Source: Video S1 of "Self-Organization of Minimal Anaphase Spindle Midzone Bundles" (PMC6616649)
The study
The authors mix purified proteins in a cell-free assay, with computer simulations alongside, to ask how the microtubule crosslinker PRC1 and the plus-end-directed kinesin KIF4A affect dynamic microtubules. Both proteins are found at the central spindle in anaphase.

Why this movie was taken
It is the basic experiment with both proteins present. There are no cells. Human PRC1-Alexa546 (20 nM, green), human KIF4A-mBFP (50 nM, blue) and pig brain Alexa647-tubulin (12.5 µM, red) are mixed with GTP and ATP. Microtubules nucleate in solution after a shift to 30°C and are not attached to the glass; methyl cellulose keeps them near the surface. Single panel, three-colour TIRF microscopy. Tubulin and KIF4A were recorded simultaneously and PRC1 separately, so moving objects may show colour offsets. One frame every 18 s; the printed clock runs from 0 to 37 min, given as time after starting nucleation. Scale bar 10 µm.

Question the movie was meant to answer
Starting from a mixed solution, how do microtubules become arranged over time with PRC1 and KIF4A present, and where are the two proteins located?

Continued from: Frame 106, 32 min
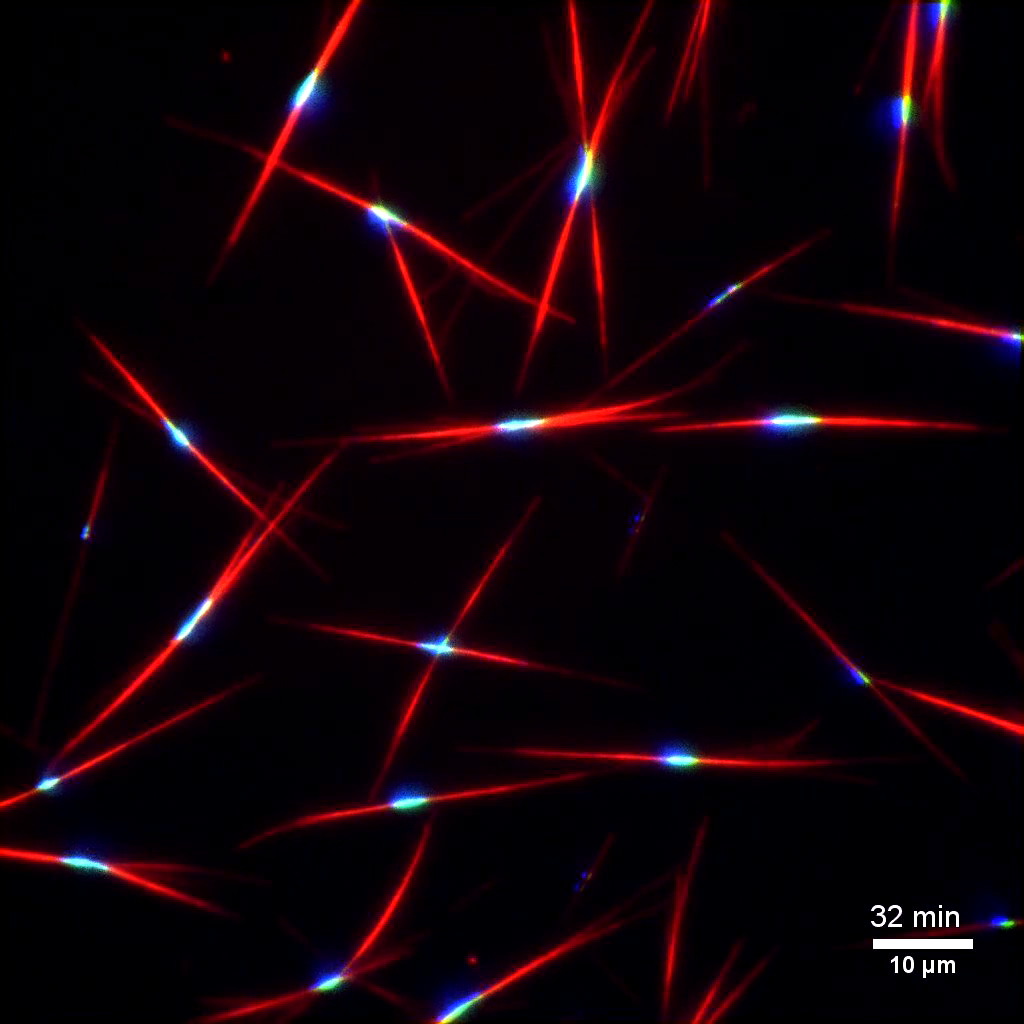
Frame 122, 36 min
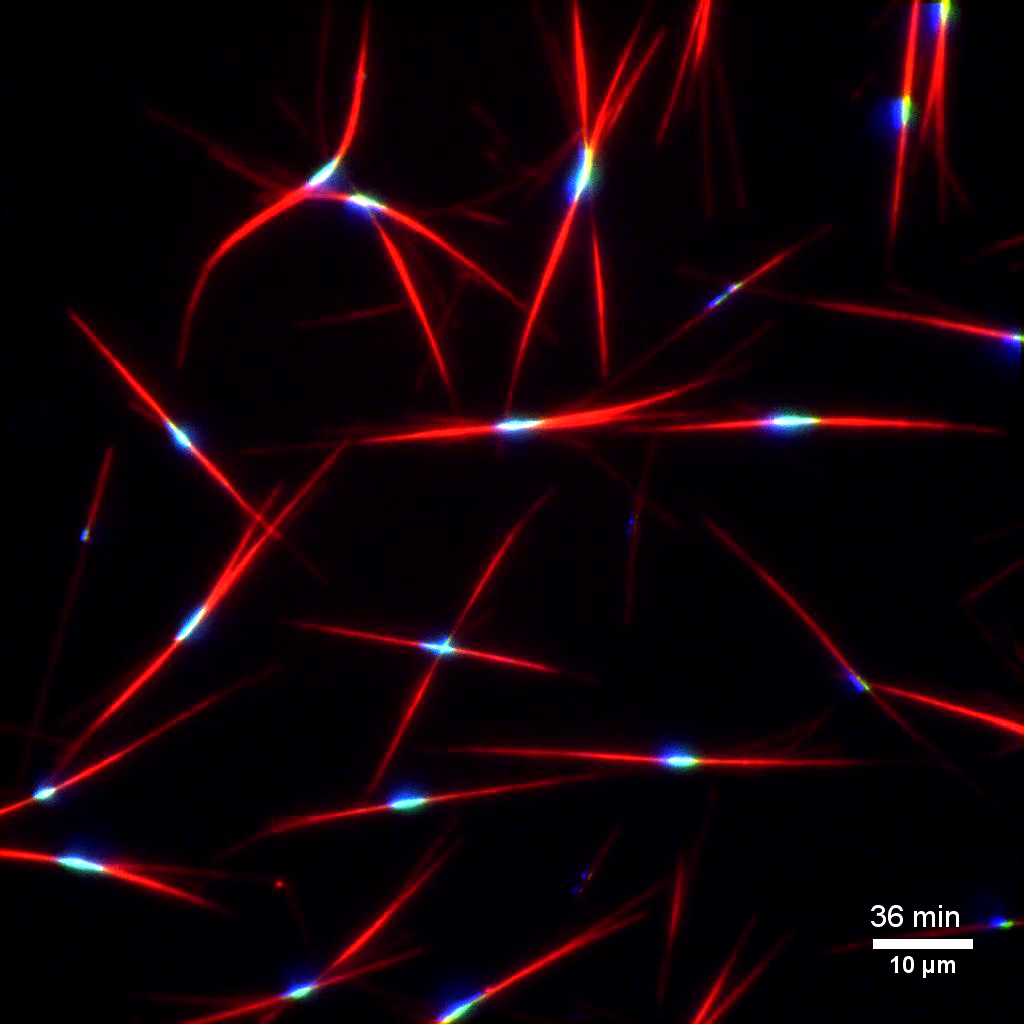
KIF4A and PRC1 are probably drawing the upper-left bundle and the forked bundle together, so their crossed arms were a capture in progress. From 32 to 36 min the two PRC1/KIF4A centres close from about 15 to 5 µm, mostly through the upper one, which first slides along its own axis toward the crossing. It then speeds up and swings sideways. The arms bend sharply because the centres probably pull while viscous drag holds the distal ends back. The zones are close but not yet fused. Pulling began while the arms crossed well outside either overlap, so a few motors and crosslinkers below detection may suffice.

At the bottom, the approaching centre retreats about 3 µm by 33 min. Its bowed arm straightens and splits near the end, with one strand still reaching the overlap above. Elastic recoil fits best: the pull on the centre weakened or the caught tip partly slipped free, and the bent arm sprang back.

Elsewhere overlaps hold their size, but growth has not stopped: one isolated bundle still adds about 5 µm, while other arms gain less. At right, arm-to-overlap contact still produces no reeling.

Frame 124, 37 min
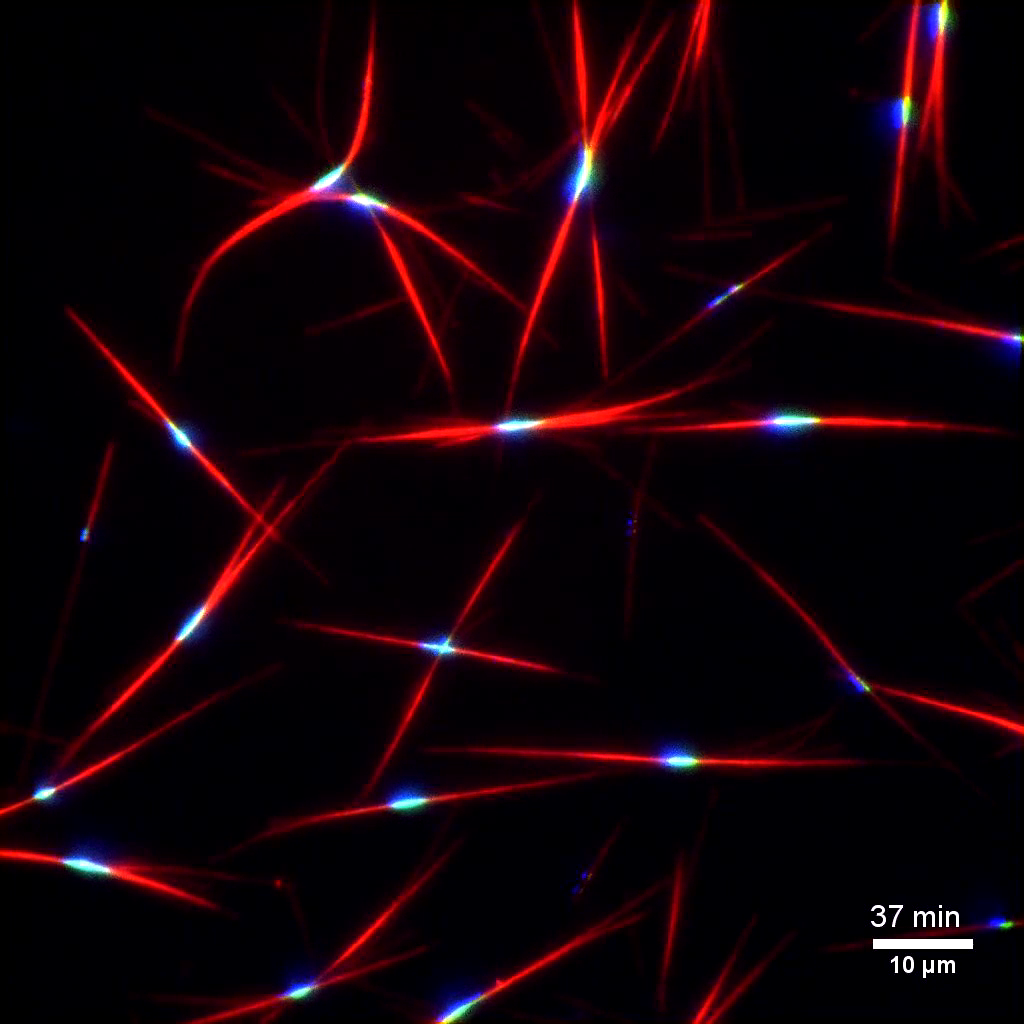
KIF4A and PRC1 are still drawing the upper-left and forked centres together, but fusion is incomplete when the movie ends. Their zones close only slightly, from about 5 to just over 4 µm, slower than the average over the preceding minutes. The upper centre makes most of the move while its arms stay strongly bent. Drag on these long arms and the need to rotate the two overlaps into line probably resist the last step. A weak KIF4A haze lies between the zones, but no continuous PRC1 bridge has formed.

Elsewhere overlaps keep their size and position, and a few arm tips advance slightly, so sliding and growth are slow but perhaps not finished. The initially separate, PRC1-coated rods have thus become long bundles and small aster-like groups, with both proteins confined to compact centres and arms apparently free of them. This fits plus ends gathered inside and minus ends outside, although polarity was never marked.

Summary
PRC1 crosslinks dynamic microtubules and, probably, KIF4A slides antiparallel partners and restrains their plus ends, so a mixed solution sorts itself into ordered assemblies. At 0–5 min, short rods grow into separate bundles, the largest about 7–8 µm long, covered by both proteins almost end to end. From about 6 min, protein-free arms emerge on either side of a central PRC1/KIF4A zone. The larger zones then shorten slowly, from about 7 µm at 9 min to 5.5–6.5 µm at 13 min and roughly 4–5.5 µm late on, while the smallest grow slightly. Bundles meanwhile lengthen to about 30–40 µm, so most of the added length is polymer; sliding is either nearly balanced by growth or has almost stalled. From 11–12 min, bundles whose arms meet begin to merge. Centres move along their own axes toward partners and fuse, as in the upper pair (15–22 min) and lower-left pair (20–25 min), giving small aster-like groups with shared centres. The last upper-left pair closes from about 15 to 4 µm between 32 and 37 min, bending its arms, without fusing.

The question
Microtubules go from scattered rods to bundles with a compact centre and two arms, and some bundles then join into multi-armed groups. PRC1 and KIF4A start along nearly the whole rod (0–5 min), then are confined to the centres, leaving the arms free of detectable protein. The movie answers arrangement and location clearly: 0 min shows the start, 9 min the three-part bundles, 22 and 32 min the merged groups, and 37 min the end state. It answers the mechanism only partly, because polarity is unmarked. The study's other movies help. PRC1 alone also gives bundles with arms, but its zones stay long, typically about 8 µm, and its centres rarely travel, ending as a loose network. Raising KIF4A gives shorter zones. Compact centres and reeling therefore probably need KIF4A; arms do not.

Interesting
1. Arms appear from about 6 min in old and young bundles alike, and also without KIF4A. Growth beyond the crosslinked centre could therefore start them, with sliding added when the motor is present. The timing is fairly secure, the cause a guess. Polarity-marked microtubules would show whether outer tips are plus or minus ends; adding tubulin mid-assay would test the shared cue.

2. Contact does not reliably lead to merging. The upper-left pair began closing with arms crossed and no detectable protein at the crossing, while the left pair's crossed arms and the right-hand arm-to-overlap contact produced no reeling. Local polarity, height above the glass or motor number could decide. The difference is clear, the reason unknown. Single-molecule imaging at crossings and varied KIF4A dose would test this.

3. Some of the thinnest bundles carry faint, dotted PRC1/KIF4A zones from about 27 min rather than continuous ones. Dots could mark individual plus ends, or proteins lost to larger bundles. I am unsure, since drift between exposures mimics separation and total PRC1 signal falls by about 40% after 9 min while KIF4A holds, perhaps from bleaching. Simultaneous three-colour imaging and PRC1 titration would help.

